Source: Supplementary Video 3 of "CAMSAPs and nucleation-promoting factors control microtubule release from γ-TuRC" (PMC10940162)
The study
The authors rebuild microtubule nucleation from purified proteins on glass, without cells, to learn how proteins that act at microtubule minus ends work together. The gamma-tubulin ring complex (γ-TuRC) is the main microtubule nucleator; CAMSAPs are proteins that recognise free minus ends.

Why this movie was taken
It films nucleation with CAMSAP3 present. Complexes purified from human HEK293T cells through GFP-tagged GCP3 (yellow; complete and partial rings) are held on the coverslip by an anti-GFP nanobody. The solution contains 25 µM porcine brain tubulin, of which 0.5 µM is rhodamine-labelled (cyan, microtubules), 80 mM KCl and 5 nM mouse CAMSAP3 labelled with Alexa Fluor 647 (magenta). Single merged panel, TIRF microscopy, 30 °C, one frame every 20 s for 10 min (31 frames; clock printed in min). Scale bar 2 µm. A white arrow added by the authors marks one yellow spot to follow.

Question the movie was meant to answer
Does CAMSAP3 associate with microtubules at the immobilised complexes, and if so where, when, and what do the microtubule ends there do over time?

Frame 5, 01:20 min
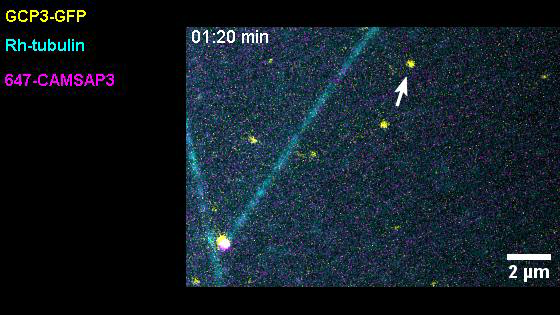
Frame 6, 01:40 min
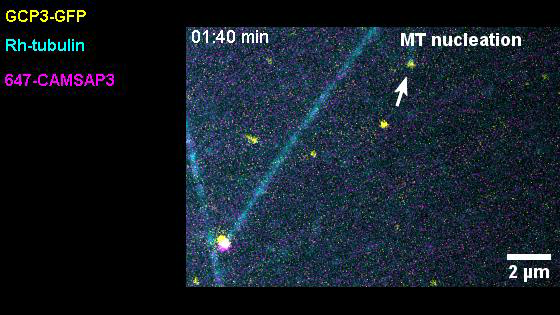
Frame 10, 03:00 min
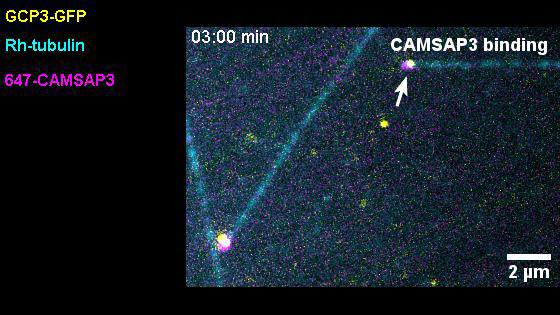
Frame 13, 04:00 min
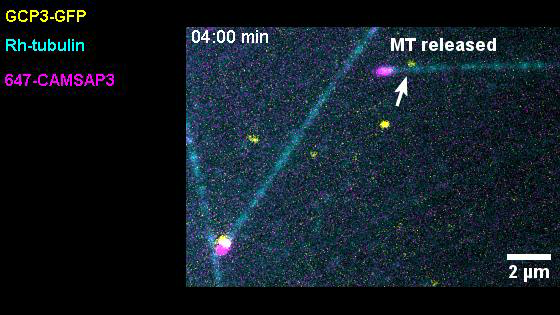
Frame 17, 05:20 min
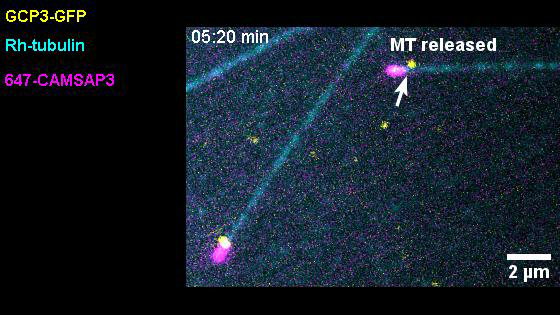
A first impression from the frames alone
Ordered sequence at one complex: nucleation, about 1 min delay, CAMSAP3 binding, then release about 1 min later with GCP3 left behind. Seen: tubulin appears at 01:40 without detectable CAMSAP3, CAMSAP3 is faint at 02:40 and strong at 03:00, and the base leaves GCP3 between 03:40 and 04:00 with CAMSAP3 on the freed end. Inference: the ring may loosen first and expose sites, or CAMSAP3 may wedge into the contact and replace it. The delay suggests a slow change in the minus-end interface after nucleation. This is one event without a no-CAMSAP3 control, so cause is not shown.

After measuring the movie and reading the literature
CAMSAP3 arrives, then the microtubule leaves its nucleator
At one complex, a newly made microtubule stays put for about a minute, then the protein CAMSAP3 gathers at its base, and about a minute later the microtubule slips free and leaves the complex behind; the authors themselves label, illustrate and count this kind of sequence.

What this movie cannot test comes first: cause. It has no same-buffer partner without CAMSAP3, and one event gives no distribution of delays.

γ-TuRC starts microtubules and normally keeps hold of their minus ends. The first reader saw, at the arrowed complex, nucleation, a minute's wait, CAMSAP3 arrival, and release a minute later.

The observation holds for this one complex. Tubulin rises at 01:40 and a filament is clear at 02:00. CAMSAP3 is no stronger than at a neighbouring complex without a microtubule until 02:40, when it jumps to 13.7 standard deviations above background. Tubulin speckles stay still until 03:40; by 04:00 they have jumped 0.9 µm while GCP3 is fixed to within half a pixel. The microtubule has uncoupled and slid along its axis. The CAMSAP3 zone then grows outward from the original base at 0.25 µm/min, as expected for CAMSAP3 marking new minus-end lattice.

The full order is filmed in 1 of 5 other movies: in Video 4 CAMSAP3 follows tubulin by 33 s and the microtubule leaves about 18 s later. Other movies limit the claim. In Video 5 CAMSAP3 follows within about 15 s yet nothing is released. In Video 2, with chTOG and no CAMSAP3, a minus end grows past its complex. In Video 7 CAMSAP3 precedes the labelled release, but the lattice does not slide. The slide is thus one event, not a rule.

The interpretation is partly supported. The missing control is in the paper: almost no release without CAMSAP3 (n=136), about 15% with it (n=269). A wait of a minute does not imply a slow change in the ring: waits of 60, 33 and 15 s in three movies fit chance binding at 5 nM to a minority of accessible ends. Loosening first and wedging by CAMSAP3 stay untested. I looked for growth before the slide and cannot exclude it, because the spot's width would not reveal 0.25 µm.

This is the authors' own result. The movie prints the steps, Fig. 3e shows this event, Fig. 3j plots binding-to-growth intervals for 14 events, Fig. 5 repeats the assay with other factors, and Fig. 8f with the Discussion proposes partial anchoring, CAMSAP entry and displacement. Work without CAMSAPs found long-lived attachment. Left over, as far as I read, are the nucleation-to-binding wait and this slide: minor points. The finding is real and already published here.

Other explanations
1. Spontaneous release, CAMSAP3 capping afterwards. For: Video 2 shows release without CAMSAP3 (with chTOG, 17.5 µM tubulin, 50 mM KCl). Against: CAMSAP3 is present for 60 s while the speckles are stationary, and release is very rare without it in the same buffer. CAMSAP3 binding an end that would have released anyway is not excluded. About 0.15.
2. Slow loosening of the ring after nucleation exposes sites. For: a gap before binding. Against: the gap varies 15-60 s over three movies, and chance arrival at 5 nM gives the same pattern. Not tested; about 0.15.
3. CAMSAP3 wedging, pushing by protofilament growth, or lattice change: the authors' model. For: CAMSAP1, which binds but does not decorate, releases about 5% of bound ends. Untested here, because growth before release is below what the movie resolves. About 0.5, as a mechanism.
4. Drift, label or spliced-frame artefact: excluded. GCP3 moves <=0.5 px while speckles move 20 px. <0.02.
5. Incomplete rings release preferentially. Against: similar GFP intensity in all classes in Fig. 3k and the authors' reply to reviewers. About 0.05.

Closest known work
PMC10940162 (source, opened) is the nearest: same event, sequence, control and binding-to-growth delays. What is left is only the nucleation-to-binding wait (3 movies) and the lattice slide (1 event).
PMC9930161 (opened, passages): human γ-TuRC holds nucleated microtubules for tens of minutes; caps on dynamic minus ends last about 1 min and minus-end dynamics then resume. No CAMSAP passage was returned.
PMC7338055 (opened, passages): Xenopus γ-TuRC stays on nucleated minus ends, detachment not observed; CAMSAP is not mentioned in the passages read.
PMC9998277 (opened, passages): model of CAMSAP3 decorating newly formed minus-end lattice, matching the zone here; no γ-TuRC passage was returned.
PMC11099078 (abstract opening only): partly closed, misaligned γ-TuRC at the minus end.

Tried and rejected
Release as tip growth alone: rejected here, speckles move with the tip. Drift: rejected. CAMSAP3 before nucleation: frames 1-5 no higher than the neighbouring spot; dim single molecules not excluded. My earlier statement that the CAMSAP3 spot was diffraction-limited and so showed no growth before the slide: withdrawn, width is insensitive to growth below about 0.25 µm. Magenta-GCP3 offset as proof of early growth: rejected, registration unverified. Slide as a general feature of release: not repeated in Video 7; Video 2 shifts (-5 to 0 px, correlation 0.47-0.65 after frame 110) not interpretable. Lower-left complex as a second event: CAMSAP3 is there from frame 1, its centroid moves from 0.2 to 0.6 µm away by about frame 16-17 and then stays; release time not definable. First speckle correlation gave a spurious -28 px at frame 10 from plus-end growth; redone. Video 6 trace sampled a neighbouring spot, not used.

